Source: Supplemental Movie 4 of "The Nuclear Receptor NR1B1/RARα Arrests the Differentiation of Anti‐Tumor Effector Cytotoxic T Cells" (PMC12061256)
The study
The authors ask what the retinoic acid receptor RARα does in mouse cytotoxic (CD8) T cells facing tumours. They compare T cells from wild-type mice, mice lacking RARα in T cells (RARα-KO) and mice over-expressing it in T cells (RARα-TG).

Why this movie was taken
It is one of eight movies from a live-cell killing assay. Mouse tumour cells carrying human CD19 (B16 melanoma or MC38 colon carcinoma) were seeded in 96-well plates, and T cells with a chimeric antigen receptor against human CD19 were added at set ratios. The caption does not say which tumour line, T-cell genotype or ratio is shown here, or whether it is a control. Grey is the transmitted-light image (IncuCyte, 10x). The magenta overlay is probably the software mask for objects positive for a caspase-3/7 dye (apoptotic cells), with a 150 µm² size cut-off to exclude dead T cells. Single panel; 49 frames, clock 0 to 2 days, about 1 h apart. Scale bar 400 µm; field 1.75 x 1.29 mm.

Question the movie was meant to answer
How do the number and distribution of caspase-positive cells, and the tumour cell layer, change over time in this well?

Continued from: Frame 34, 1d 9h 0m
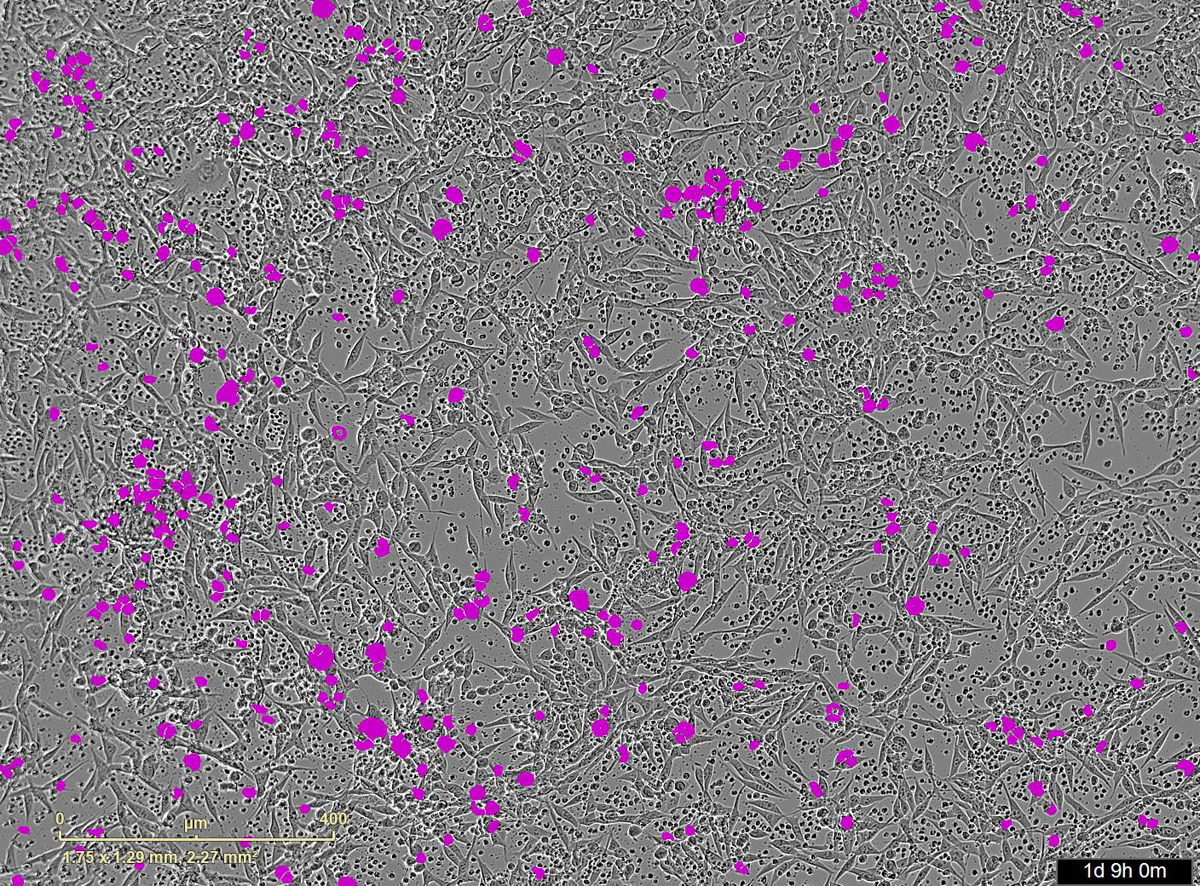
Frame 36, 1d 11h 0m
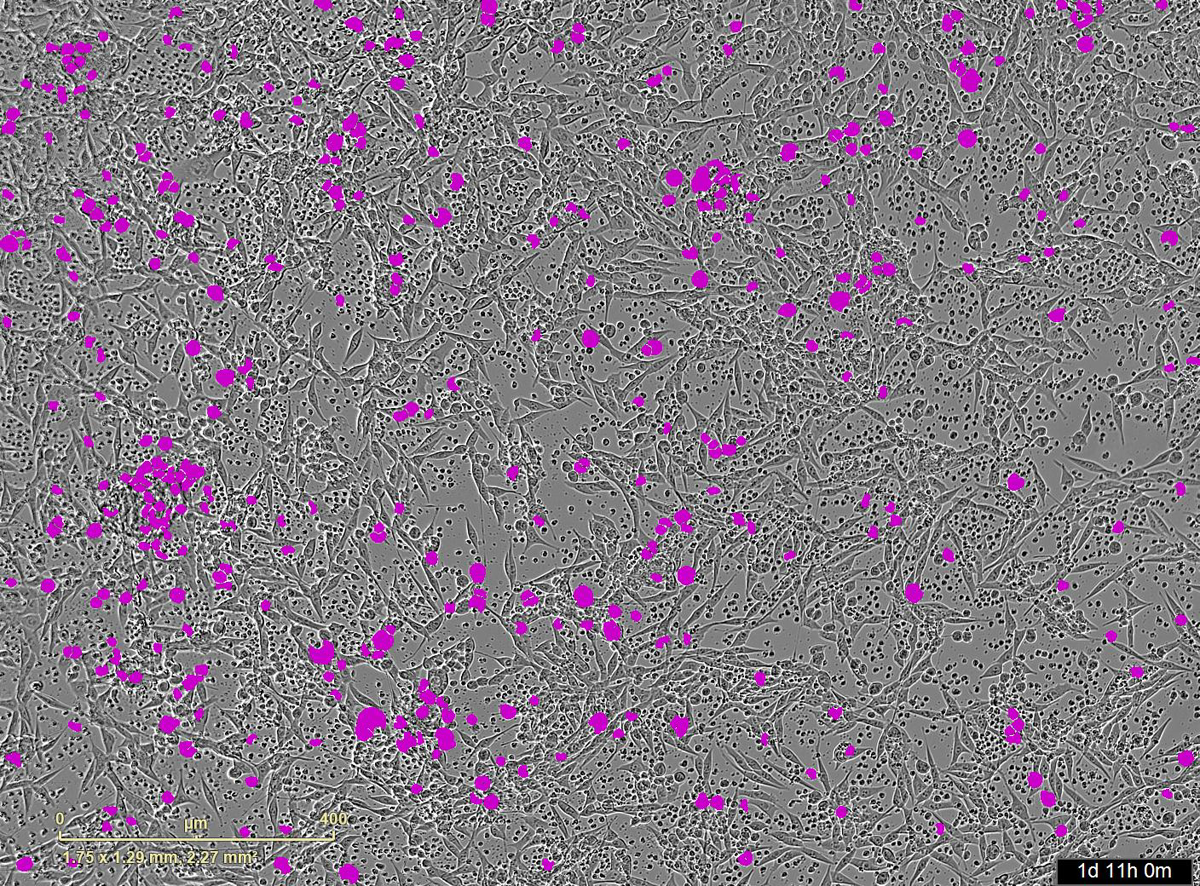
Apoptosis is still climbing, from about 270 to roughly 290 caspase-positive objects, and the granular clump of the original hot spot is one of its stronger centres. Marked cells there become denser by 10 h and stay so at 11 h, so the dip at 8 h was brief. Marks also gather beside the unusually large body by 11 h, while some other sites lose them, and the layer outside the clumps gains at least as much. T cells held among many targets could kill repeatedly in the clumps, but crowding or T-cell death still fits.

Old corpses are probably losing signal. One ring-marked body is filled at 10 h and unmarked by 11 h; the other shrinks to a small mark. A large neighbouring corpse goes from filled to holed to notched, and the unusually large body also becomes notched. Dye leaking from ruptured, secondarily necrotic cells could do this, though the mask may simply be segmenting uneven signal.

Spindle cells remain attached between the clumps and the gaps persist, so local killing still does not clear the layer.

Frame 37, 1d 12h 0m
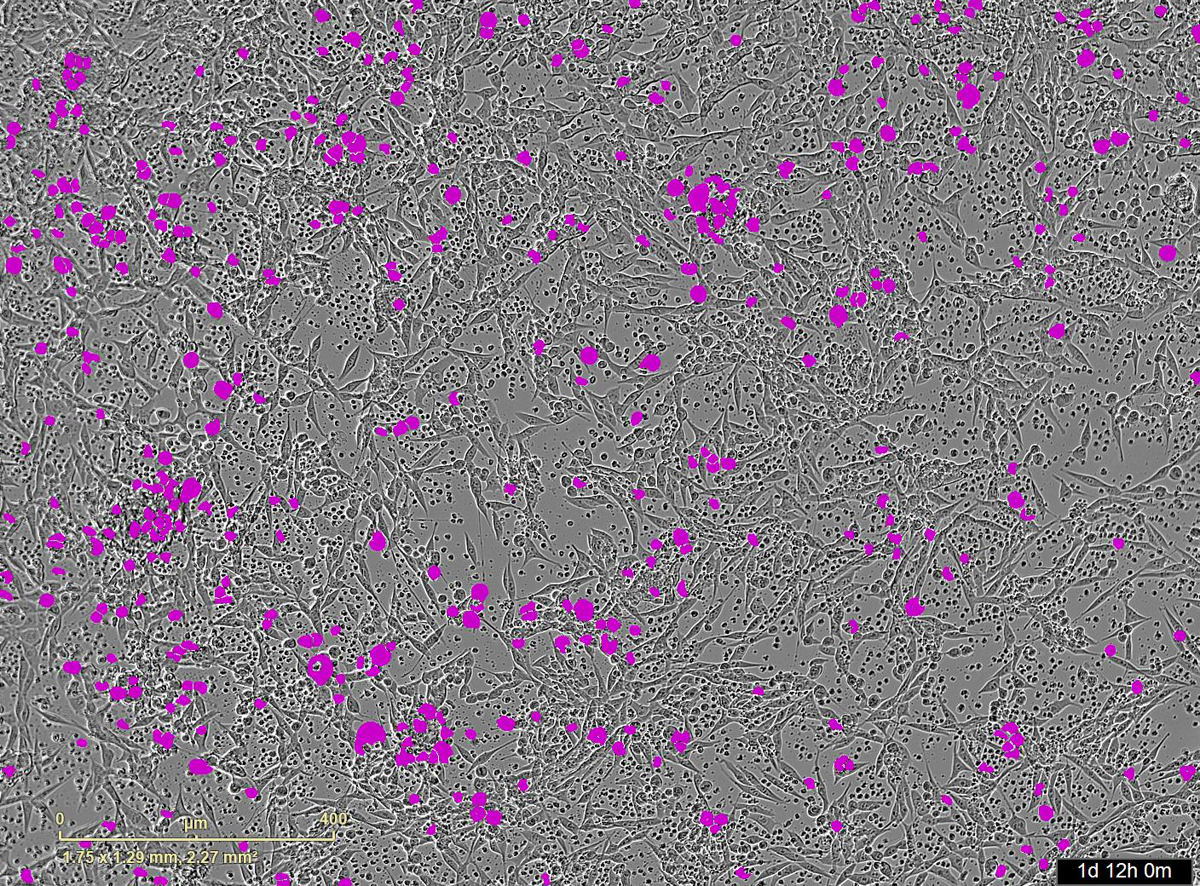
Apoptosis rises again, to roughly 310 caspase-positive objects, and this hour the gain lies outside the strongest clumps. In the granular clump of the original hot spot, marked cells are slightly fewer than before, though one tumour-sized mark now stands at its edge. The layer above it, on the same side, gains a loose group of marks instead. Beside the unusually large body, marks now encircle an unmarked core. The central-right clump also stays heavily marked, and a small clump far from the hot spot gains a few. T cells pressing on clump edges could produce such rims, but dying T cells stuck there could too.

The large notched corpse now shows an enclosed hole again, while several isolated tumour-sized corpses hardly change. That reversal weakens my suggestion of progressive dye leakage: uneven signal cut by the mask, or a shifting corpse, is more likely.

Spindle cells between clumps remain attached and the gaps persist, so the survivors still hold the layer.

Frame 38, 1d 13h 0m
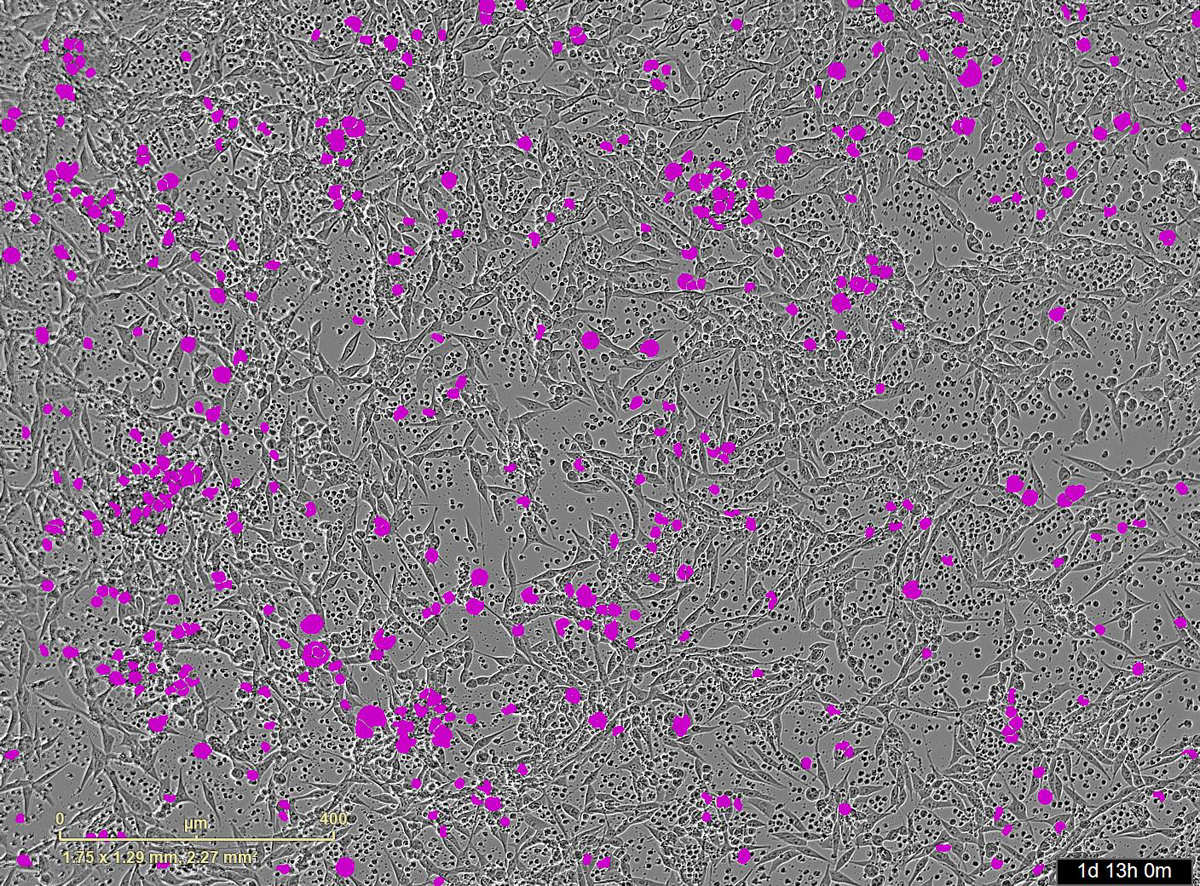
Apoptosis pauses for this hour, at roughly 315 caspase-positive objects, with new marks about balanced by marks lost. What is new is a small group of marked cells, some tumour-sized, along the spindle-cell strands bordering a gap on the side farthest from the hot spot, beside a tumour-sized mark already there. T cells have probably reached fresh targets, although drifting corpses could contribute.

Beside the holed corpse, a small two-part mark becomes one full, tumour-sized disc in place. Caspase-cleaved dye probably built up through a dying tumour cell, though two adjacent cells could also have merged in the mask. The unusually large body now separates into a big round part and a smaller neighbour, favouring more than one cell over a single swollen corpse.

In the central-right clump, marks are less merged and more spread out, while the hot-spot clump stays dense. Spindle cells remain attached and no cleared zone opens, so killing still does not overcome the layer.

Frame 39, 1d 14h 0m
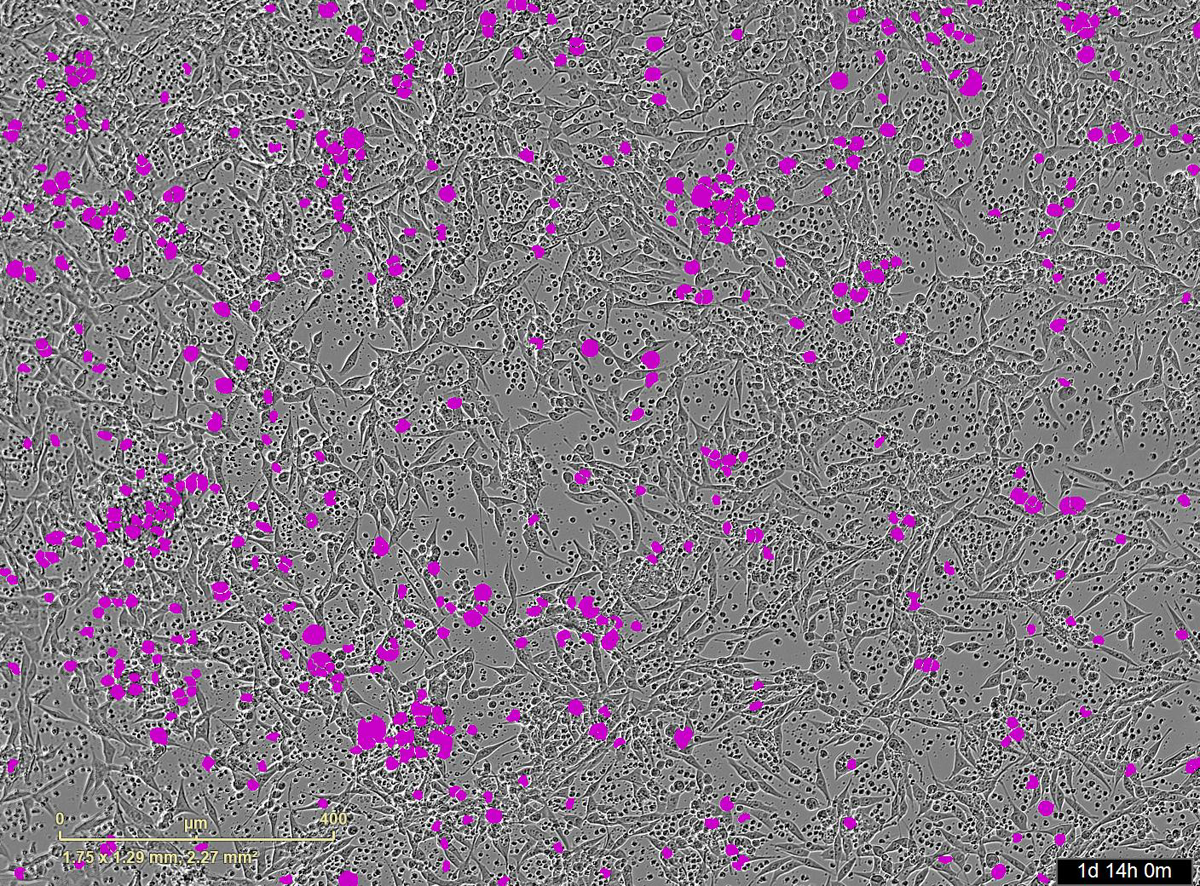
Apoptosis resumes its rise, to roughly 320 caspase-positive objects, as marks in the clumps multiply and merge. The clump beside the unusually large body gains marked cells on several sides, and the central-right clump fills in again, so its looser pattern an hour ago was brief. New groups also appear among crowded cells at the far upper corner opposite the hot spot and in a clump near the top on the hot-spot side. Meanwhile, scattered marks in the lower centre thin out. T cells gathering on clustered targets could do this, but T cells dying in the crowd would look similar.

The tumour-sized marks along the far-side gap remain, which favours dying cells held there over drifting corpses. The unusually large body is again one irregular mark, so last hour's split is weak evidence for two cells.

Spindle cells remain attached beside the clumps and the gaps do not clearly widen, so survivors still hold the layer.

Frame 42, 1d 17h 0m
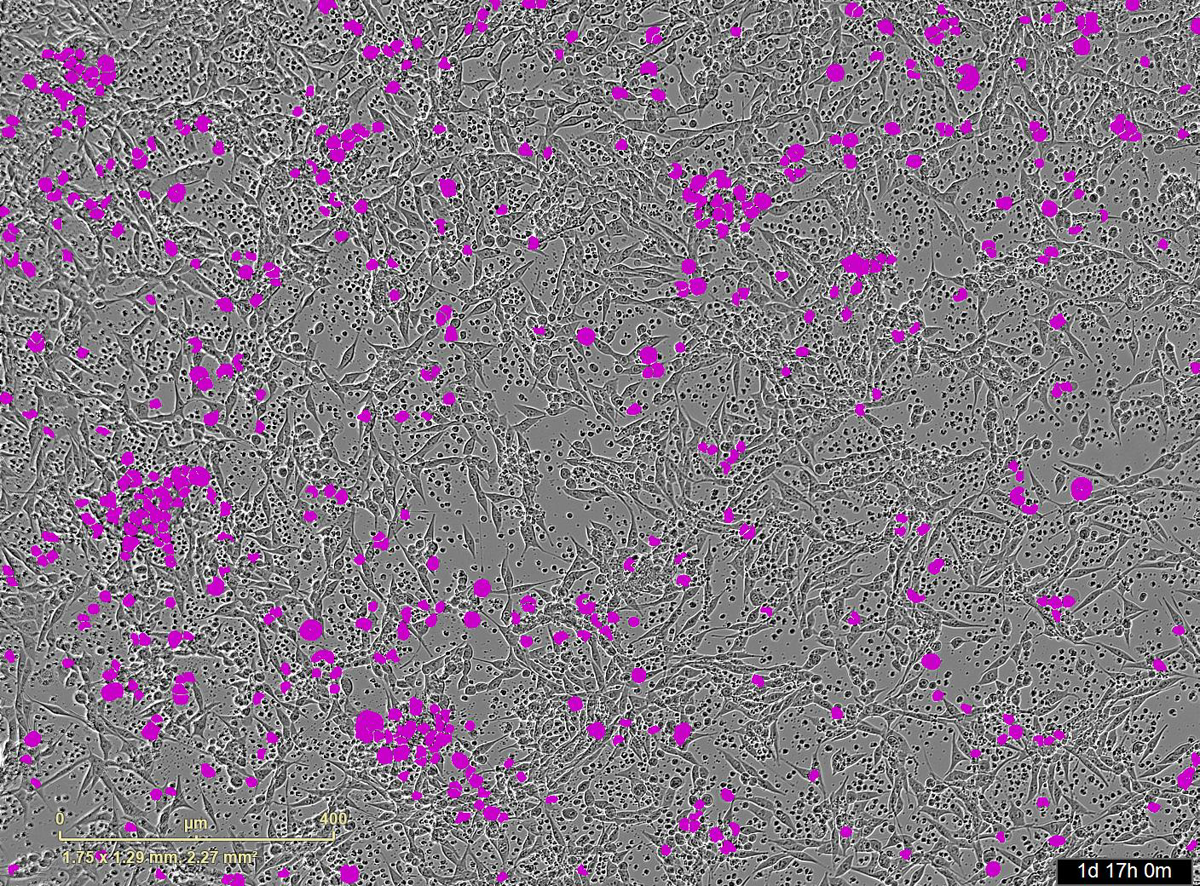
Apoptotic signal keeps building in the clumps, although the number of separate caspase-positive objects stays near 310-325: neighbouring marks merge, and the total marked area grows by about a tenth in three hours. The hot-spot clump is denser by 15 h, loosens slightly at 16 h, then reaches its heaviest marking yet at 17 h, spreading along its lower edge. The clump in the near upper corner gains marked cells more steadily, and the one beside the unusually large body sends out a trail of marks among adjoining crowded cells. Meanwhile, marks thin out below the hot-spot clump. Killing passed between neighbours would fit this outward spread, but so would T cells gathering and dying there.

At the far-side gap, a two-lobed mark becomes one large, round disc, about 34 µm across, over three hours. A dying tumour cell probably rounded and swelled as dye filled it, although two touching bodies could have merged. The holed corpse shrinks to an arc, so fading signal becomes more plausible again.

Spindle cells still border persistent gaps, with no clear collapse of the layer.

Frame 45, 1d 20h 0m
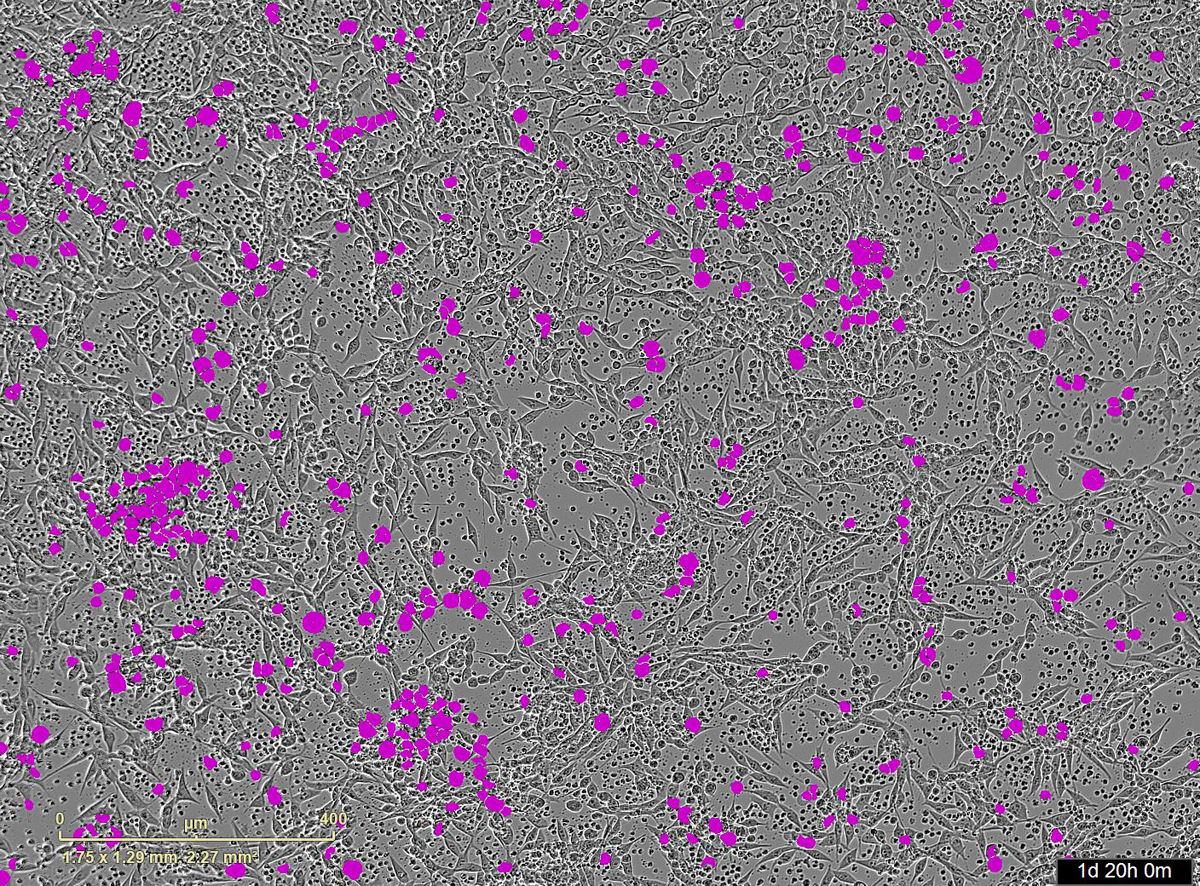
Apoptosis rises to roughly 350 caspase-positive objects, while death takes hold in another crowded patch. Beside the central-right clump, a compact cluster of marked cells gains a growing trail through the neighbouring crowded cells, extending hour by hour from 18 h and about doubling in marked area. T cells killing from neighbour to neighbour would fit this, but so would T cells dying as they gather. In a crowded strand above the hot-spot clump, marks line up in an arc by 19 h and hold, while a new group appears in the lower corner on that side.

Old corpses are also leaving the count. The unusually large body loses most of its mark by 19 h, and a tumour-sized disc on the hot-spot side goes from full to notched to crescent-shaped. This one-way loss supports fading dye, perhaps from membrane rupture, though corpse breakup remains possible.

The hot-spot clump stays dense and spindle cells still border persistent gaps, so the layer holds.

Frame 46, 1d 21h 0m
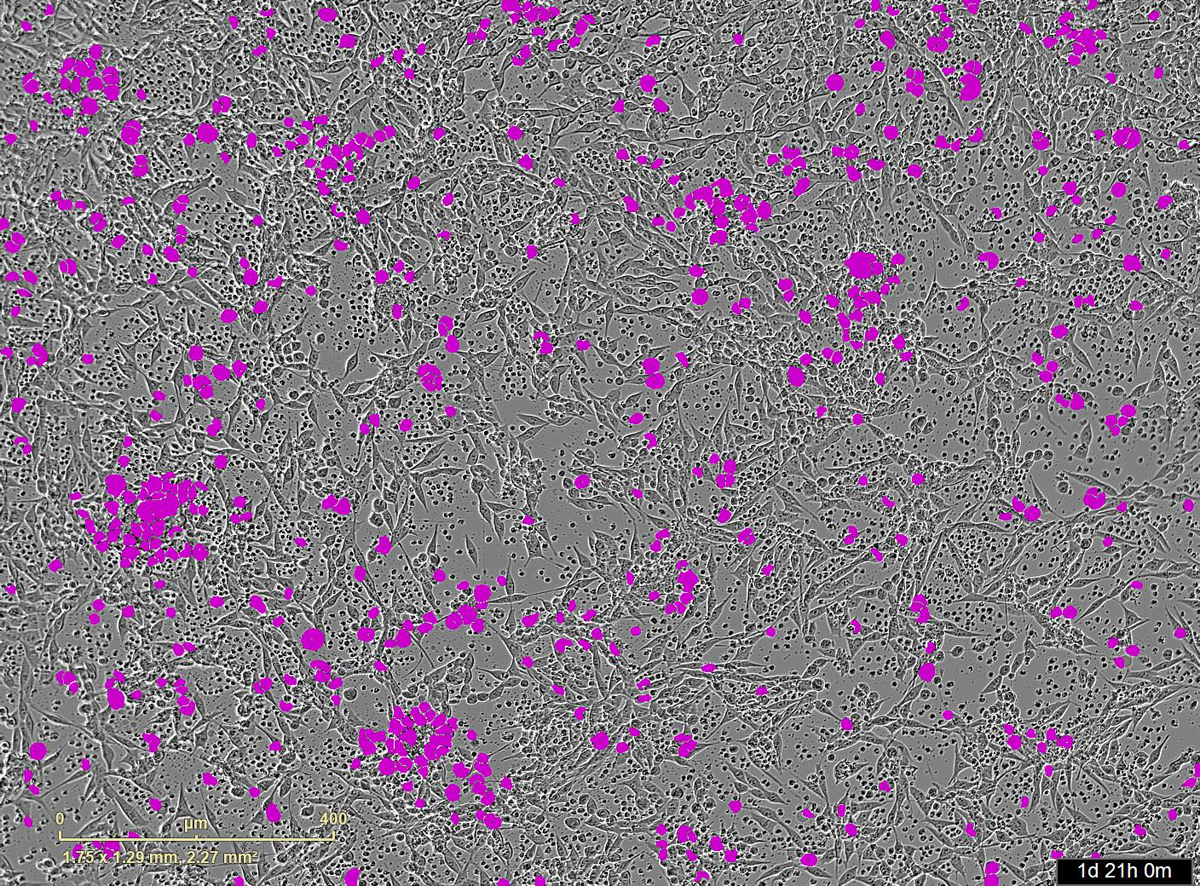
Apoptosis keeps rising, to roughly 360 caspase-positive objects, with clumps taking a large share of the added signal but the layer between them gaining too. In the crowded strand above the hot-spot clump, the arc of marked cells broadens into a looser group. The lower-centre clump fills in around a small unmarked core, and a tumour-sized mark appears at the edge of the hot-spot clump, which is itself more heavily marked. T cells killing from clump edges would fit this, but so would T cells dying there. Marks along the top border seem to increase partly because the field has shifted by about 25 µm.

Large corpses change in opposite directions. The round disc at the far-side gap becomes notched, perhaps breaking up, whereas a large body marked only by an arc refills into a nearly complete, fissured disc. One-way dye fading therefore cannot explain all such shapes; uneven signal or newly dying cells beside a corpse probably contribute.

Spindle cells still border persistent gaps, so the layer holds.

